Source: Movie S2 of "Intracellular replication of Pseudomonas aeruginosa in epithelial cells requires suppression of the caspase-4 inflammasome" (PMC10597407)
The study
The authors infect cultured human epithelial cells with P. aeruginosa that have or lack parts of the type three secretion system (T3SS, which injects effector proteins into host cells), and use time-lapse imaging to follow the bacteria inside cells and the fate of the host cells.

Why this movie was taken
To compare unmodified corneal epithelial cells (hTCEpi, top row, "wt") with cells lacking caspase-4, a sensor of cytoplasmic LPS (CASP4 knockout, bottom row). Columns, left to right: wild-type PAO1; PAO1ΔexoSTY (lacks all known T3SS effectors); PAO1ΔexsA (lacks the entire T3SS). Blue: Hoechst, all nuclei. Red: propidium iodide, nuclei of permeabilized (dead) cells, pink over blue. Green: GFP in bacteria, from a T3SS reporter in PAO1 and ΔexoSTY (T3SS-negative bacteria are not seen) but arabinose-induced in ΔexsA. Grey: cell outlines. Infection lasted 3 h, then amikacin killed extracellular bacteria. Imaged hourly, 4 to 20 h post-infection. No scale bar visible in the frames supplied.

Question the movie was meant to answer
Does loss of caspase-4 change host cell survival or the amount of intracellular bacteria, and does this depend on the bacterial strain?

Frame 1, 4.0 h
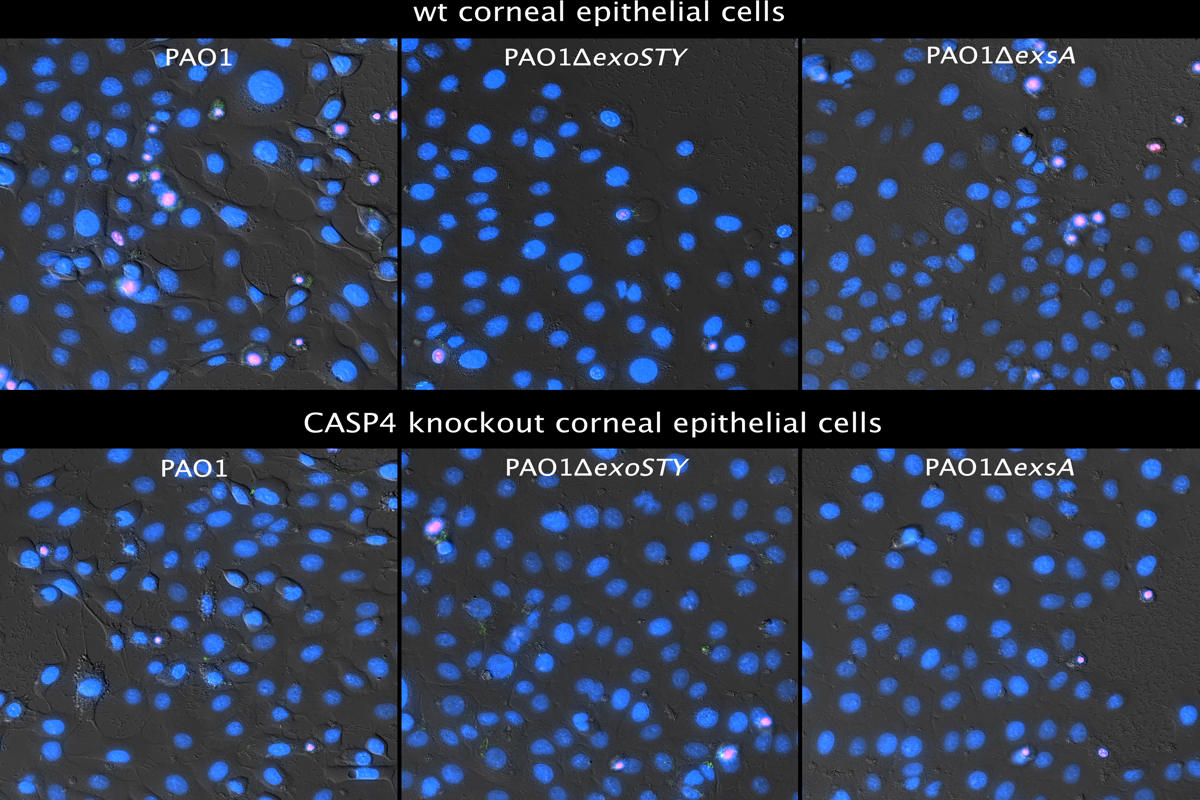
Corneal epithelial cells normally form an adherent sheet that keeps bacteria out, but *P. aeruginosa* can invade them. Its T3SS needle injects ExoS, ExoT and ExoY; in earlier work ExoS helped bacteria leave vacuoles and live in the cytoplasm, while bacteria lacking the T3SS stayed largely vacuolar. LPS reaching the cytosol can activate caspase-4, which cleaves gasdermin D to open membrane pores, killing the cell and removing the bacterium's niche. Knocking out CASP4 tests whether this sensor sets how long host cells survive and how many bacteria they hold.

One hour after the 3 h infection ended, most cells in all six conditions exclude propidium iodide, so their membranes are intact. Wild-type cells given PAO1 have the most permeabilized nuclei, roughly fifteen, against only a few in the knockout. Yet PAO1-infected cells of both genotypes look retracted and rounded, probably because ExoS and ExoT disrupt actin, so this injury does not seem to need caspase-4. Cells given either mutant stay flatter, with scattered deaths. T3SS-reporter bacteria are sparse, seen in small patches by a few ΔexoSTY-infected knockout cells and near dying PAO1-infected wild-type cells; ΔexsA bacteria are not evident, perhaps because arabinose induction is not yet detectable. One time point cannot separate early caspase-4 killing from differences between fields.

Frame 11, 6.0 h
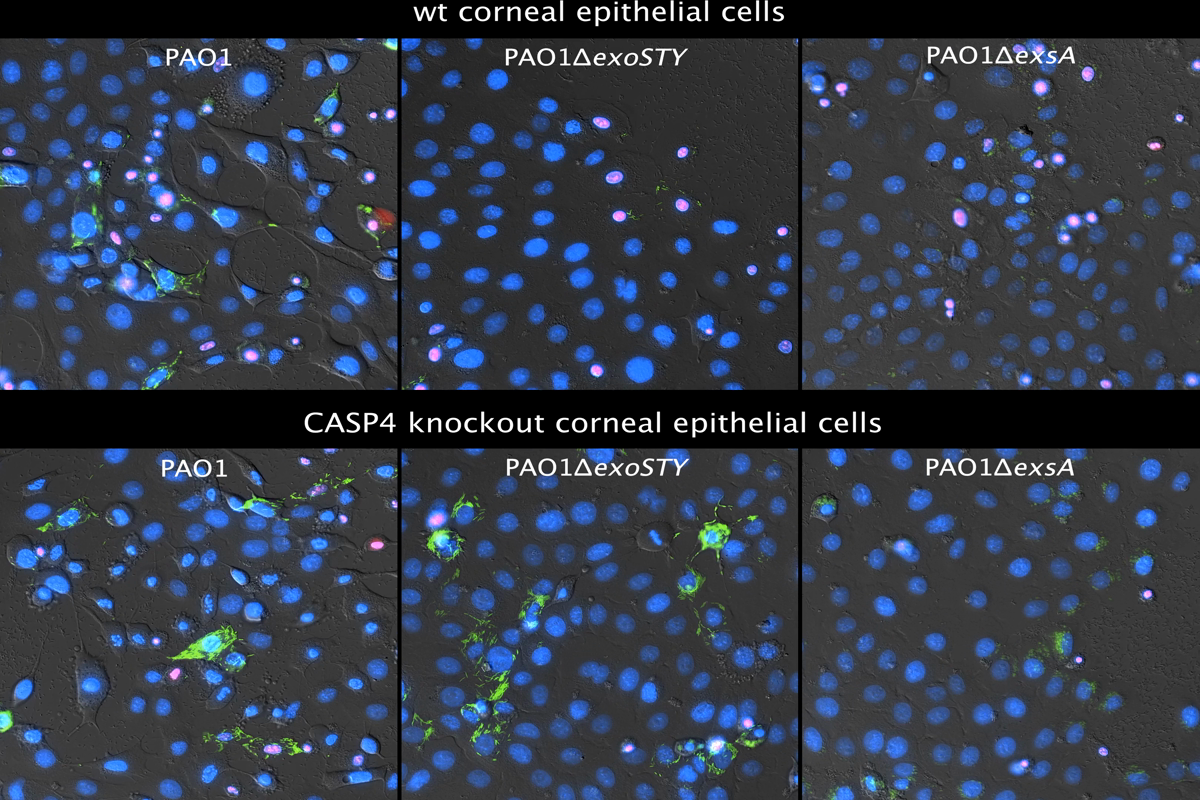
Bacteria that have switched on their T3SS are now multiplying and spreading inside living cells, and the knockout cells carry far more of them. In ΔexoSTY-infected knockout cells, small patches at 5 h become dense, cell-wide populations by 6 h around nuclei that mostly still exclude propidium iodide. That spread suggests cytosolic growth without ExoS, though reporter induction also adds brightness. One loaded cell has contracted, leaving bacteria-filled processes, so injected effectors are not the only cause of rounding. A nearby cell appears to be in mitosis.

In wild-type cells, ΔexoSTY instead coincides with a cluster of neighbouring nuclei becoming permeable by 5 h, with few bacteria beside them. Caspase-4 pores are a likely cause, destroying the niche before it fills. PAO1 fills some cells of both genotypes, perhaps because its effectors delay this response.

ΔexsA bacteria are now faintly visible in both genotypes, which fits delayed arabinose induction. A few more wild-type cells have died there, so some death needs no T3SS.

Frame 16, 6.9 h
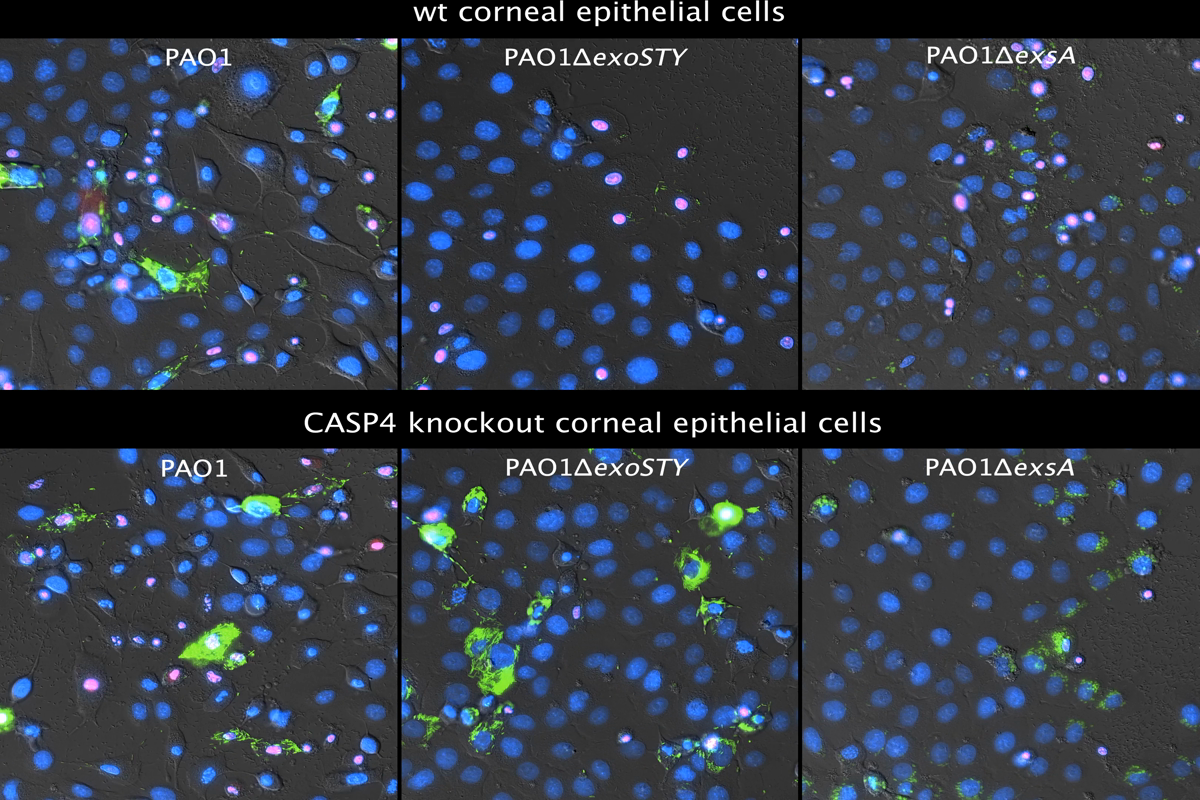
Caspase-4-deficient cells are letting T3SS-on bacteria multiply fast: the area they occupy in the ΔexoSTY field has about doubled in an hour. Separable rods have thickened into near-solid masses in parts of several hosts, beside nuclei that still exclude propidium iodide, and neighbouring cells are filling too. The contracted host has rounded into a bacteria-packed body, its nuclear signal now too saturated to judge permeability. Other cells there shrink with few visible bacteria, so injury is not confined to heavily loaded hosts. The metaphase plate has gone, probably through division, but I cannot identify the daughters.

Wild-type cells still show no such expansion of ΔexoSTY, consistent with early loss of the niche. With PAO1, at least two bacteria-bearing wild-type cells have become permeable while another fills, so any delay from effectors is temporary. PAO1 also roughly doubles the permeable nuclei among knockout cells, to about twenty, some without obvious bacteria, indicating caspase-4-independent death, perhaps from effector toxicity.

ΔexsA bacteria brighten as clustered perinuclear spots in both genotypes, mostly beside intact nuclei. That fits vacuolar confinement, where LPS would largely escape caspase-4, though ongoing GFP induction contributes.

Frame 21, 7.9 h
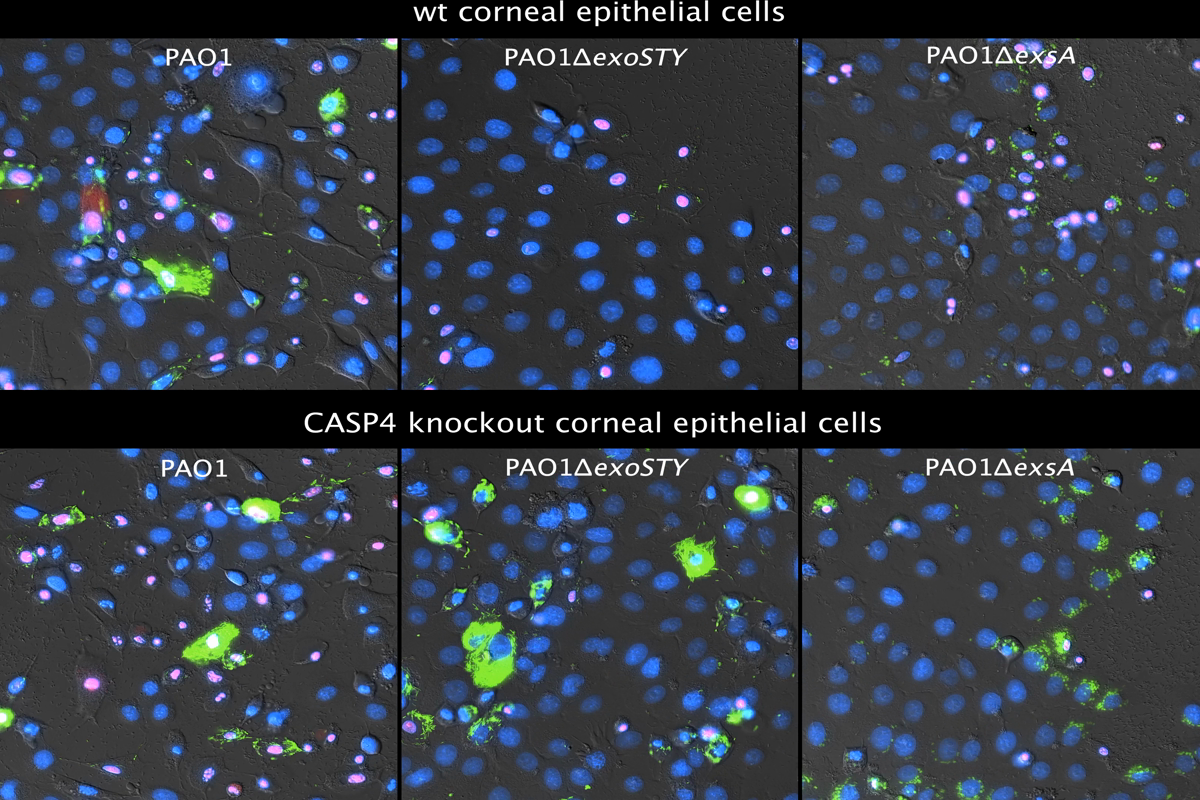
PAO1 is now killing caspase-4-deficient cells faster than wild-type ones. Permeable nuclei in the knockout field have risen within an hour from about twenty to thirty-five, against about twenty-six in wild type, and many have few visible bacteria. The early protection has gone, so effector injury probably dominates there. PAO1 has also packed one wild-type cell and another host has rounded, so caspase-4 does not stop every wild-type cell from filling.

ΔexoSTY bacteria are still expanding in living knockout cells. One host has gone from a partial crescent of bacteria to a completely packed cell, and the large population spanning two adjoining nuclei has nearly closed its gaps, as expected for growth through cytosol. A nearby loaded cell has instead shrunk and lost most of its GFP, perhaps because bacteria escaped or met amikacin through a leaky membrane. Several knockout cells with little visible GFP bleb while excluding propidium iodide, as does a wild-type ΔexoSTY-infected cell. This resembles apoptosis and needs no caspase-4.

With ΔexsA, more wild-type nuclei have become permeable among punctate bacteria, whereas the knockout's bacteria-bearing cells mostly remain intact. That weakens my suggestion that these bacteria largely escape caspase-4: some vacuoles may leak LPS.

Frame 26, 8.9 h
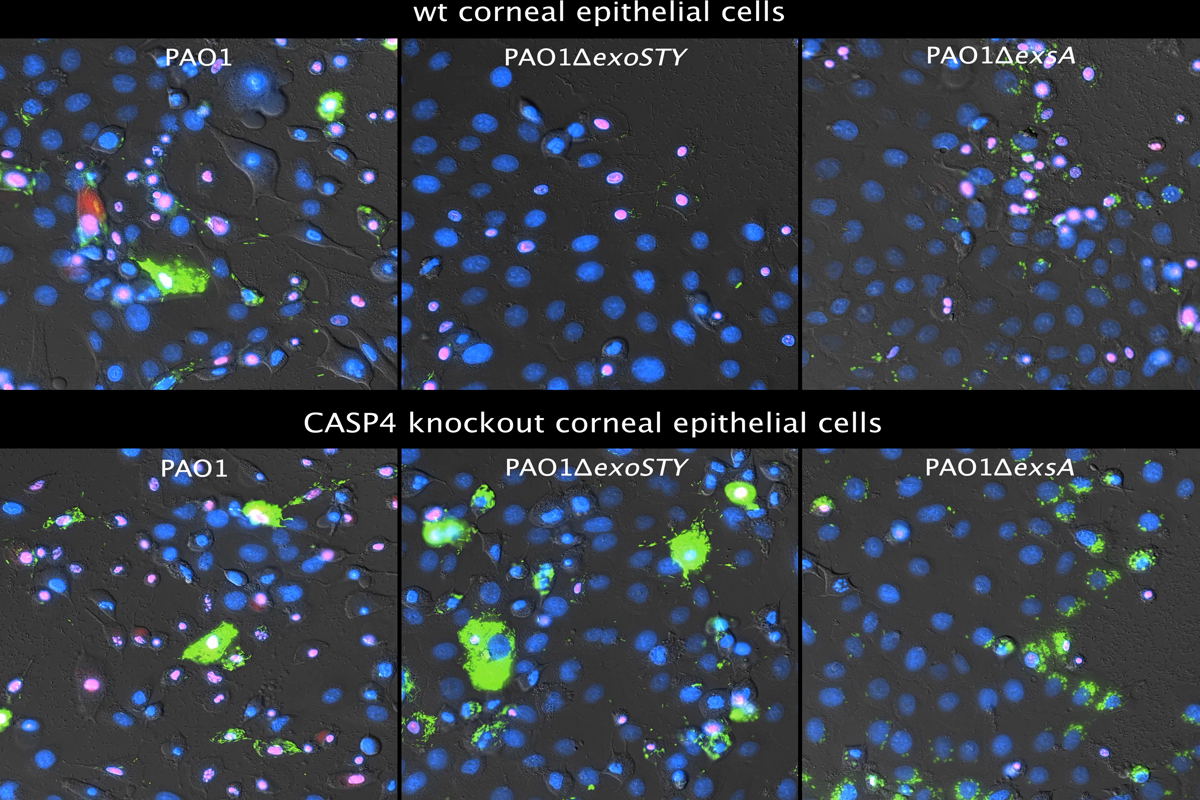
Heavily colonized caspase-4-deficient cells are reaching the limit of what they can hold, so growth is giving way to host collapse. The packed ΔexoSTY-infected cell has contracted into a rounder body, with bacteria now scattered beyond its margin. These may sit in thin processes left as the host retracted, or may be escaping; amikacin should kill any that are truly outside. The large two-lobed population has nearly closed over and appears to occupy two adjoining cells. The smaller one's nucleus has shrunk and probably taken up propidium iodide, while the larger one's still excludes it; both stay packed. Two other infected hosts now look rounded and blurred, probably because they are lifting off. More neighbours with little GFP have shrunk or blebbed, so caspase-4 loss delays death rather than preventing it.

Wild-type cells still hold few ΔexoSTY bacteria. One blebbing cell there has become smooth and rounded yet excludes propidium iodide.

PAO1 populations change little, but deaths continue: the knockout field has about forty permeable nuclei, against nearly thirty in wild type, and the nucleus of a rounded wild-type host has brightened, possibly marking permeabilization. ΔexsA bacteria remain punctate and perinuclear in both genotypes, without cell-wide spread.

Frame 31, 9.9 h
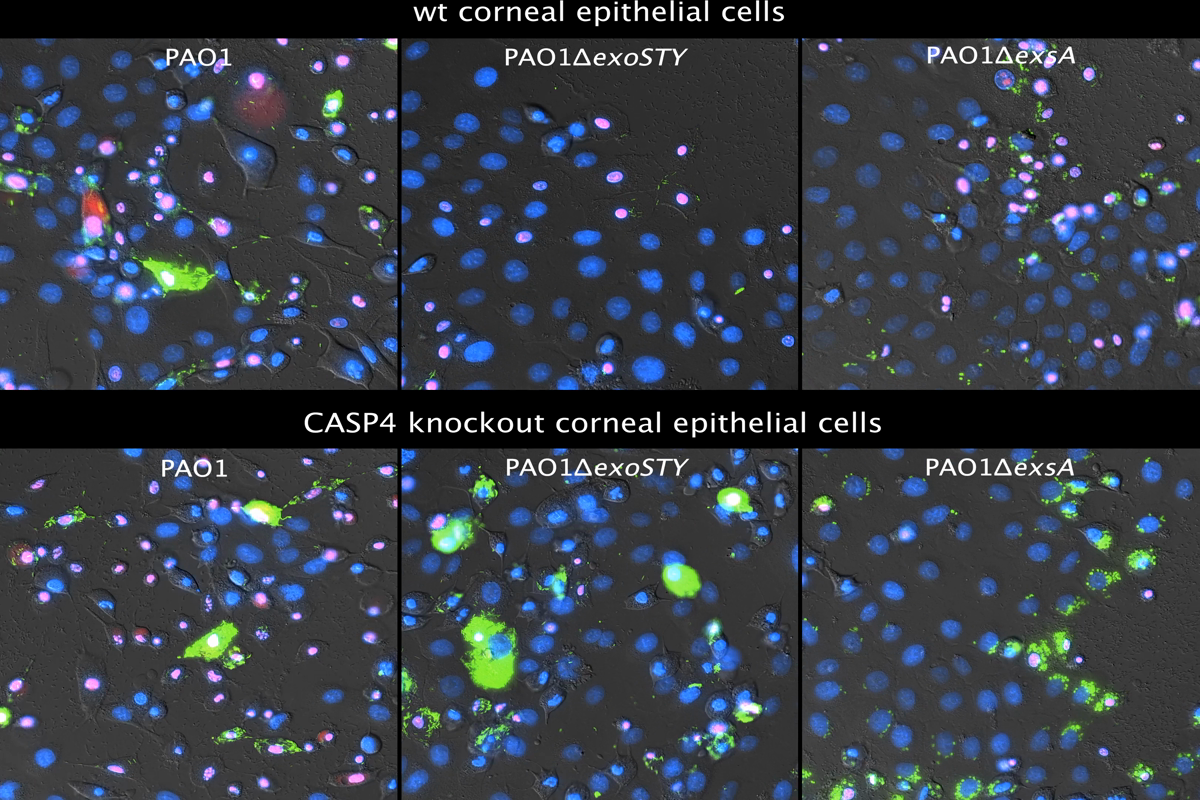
Caspase-4-deficient hosts can lose their grip on the substrate while still holding their bacteria. The packed ΔexoSTY-infected cell has drawn in its ragged edge and become a smooth, rounded body, with its nucleus pushed to one side and still without an obvious propidium iodide signal. The bacteria that lay beyond its margin have mostly disappeared. This favours retracting processes over wholesale escape, although stragglers could have been killed or lost. The large two-lobed population barely changes, as if near capacity.

In wild-type cells given PAO1, a ballooning cell with no obvious bacteria has become permeable: its swollen body is now a diffuse propidium iodide haze beside a compact, stained nucleus. This looks like lytic rupture, but whether caspase-4 or effector toxicity drove it is unclear. PAO1 keeps permeabilizing knockout cells too, so about half their nuclei are now stained. Another wild-type ΔexoSTY-infected cell has begun blebbing, while elsewhere a lone bacterium beside an intact nucleus has lengthened by roughly a third, so sparse bacteria can still grow there.

ΔexsA bacteria remain punctate and perinuclear. At the knockout's free edge, a host ringed by them has become permeable: these bacteria can share a cell's death without caspase-4.

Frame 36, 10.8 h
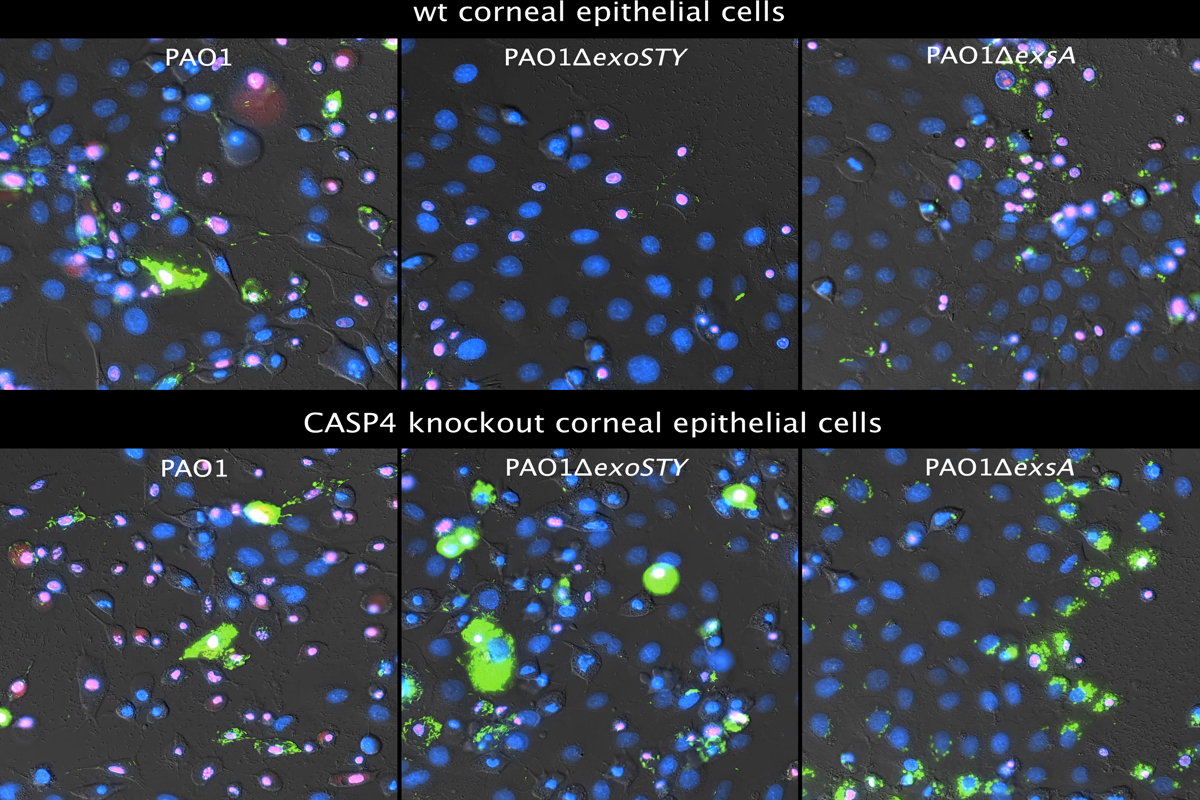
Caspase-4-deficient hosts are still collapsing around their bacteria without emptying. The packed ΔexoSTY-infected cell has pulled into a nearly perfect sphere, and a second loaded host has exchanged its ragged fringe for compact, sharp-edged lobes. The bacteria stay enclosed, so the membranes probably remain largely continuous, although bright signals over the nuclei make propidium iodide hard to judge. The large two-lobed population barely changes, which supports a growth plateau. Nearby, a nucleus with few visible bacteria has become permeable, so death continues without caspase-4.

In wild-type cells given PAO1, a ballooned cell has lost its extensions and rounded while still excluding propidium iodide, so detachment precedes permeabilization there. A permeable neighbour has lost its intense cytoplasmic propidium iodide signal, perhaps because its contents leaked away or the corpse was partly shed. In the PAO1 knockout field nearly two thirds of nuclei are now permeable, against under half in wild type.

A wild-type cell in the ΔexsA field has rounded with its chromatin in a metaphase-like bar: cells without obvious bacteria can still enter mitosis. ΔexsA bacteria stay punctate in both genotypes, but another bacteria-ringed knockout host at the free edge has become permeable and kept its clusters.

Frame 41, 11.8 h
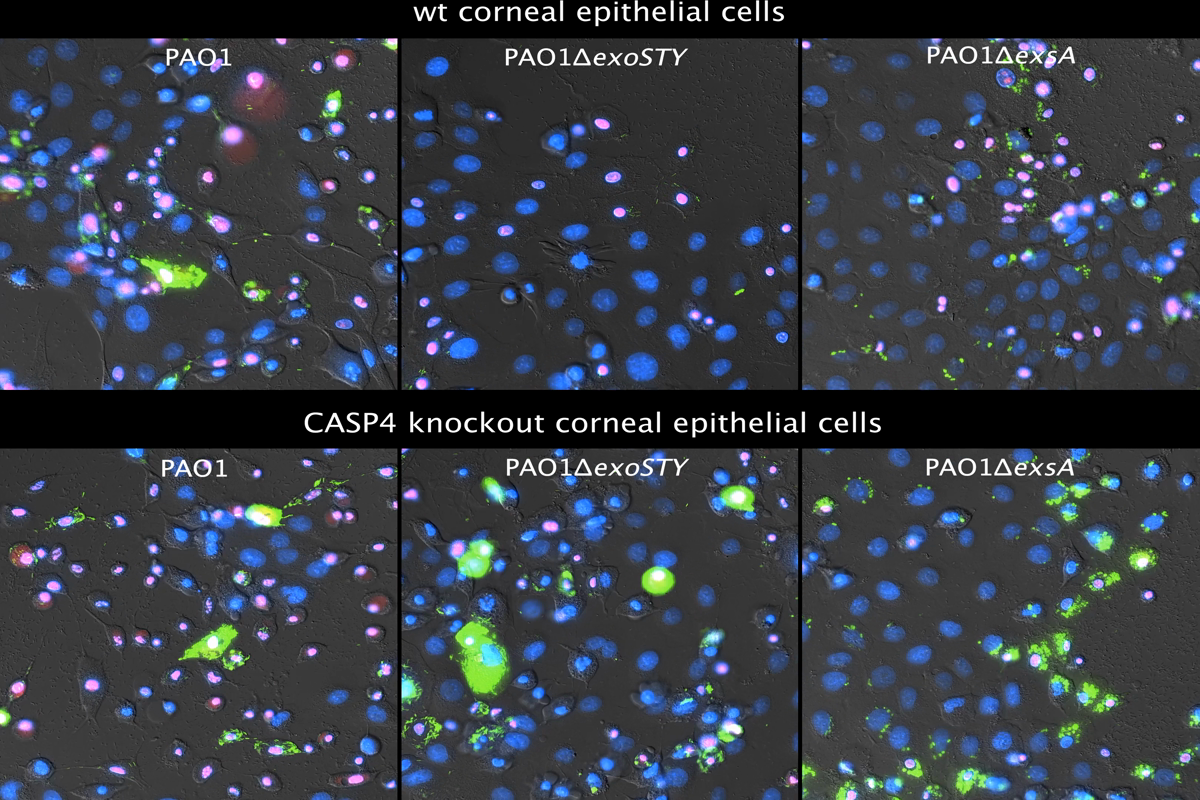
Wild-type cells facing ΔexoSTY are dividing and dying side by side. In one, the chromatin lies in a dense metaphase plate inside a rounded outline. Nearby, two small rounded bodies sit close together, each with compact chromatin that excludes propidium iodide and thin retraction fibres around them, which looks like late division. A third, previously flat cell has collapsed into a small body ringed by radial fibres, with a ragged, condensed nucleus and a separate fragment. It holds no visible bacteria and still excludes the dye, which suits early apoptosis better than immediate pyroptotic lysis, though mitotic rounding is possible.

In wild-type cells given PAO1, the ballooned cell that excluded propidium iodide an hour ago now has a stained nucleus and a diffuse haze across its body. It detached before it became permeable, as expected for late lysis, though caspase-4 pores and effector injury remain indistinguishable.

In the knockout, another ΔexoSTY-loaded host has pulled its ragged edge into a smooth, elongated body, and the spherical host has shrunk slightly while still packed. The two-lobed population has smoothed its outline without gaining area, so growth there has stopped.

The metaphase-like bar in the wild-type ΔexsA field is gone, consistent with division. ΔexsA bacteria stay punctate.

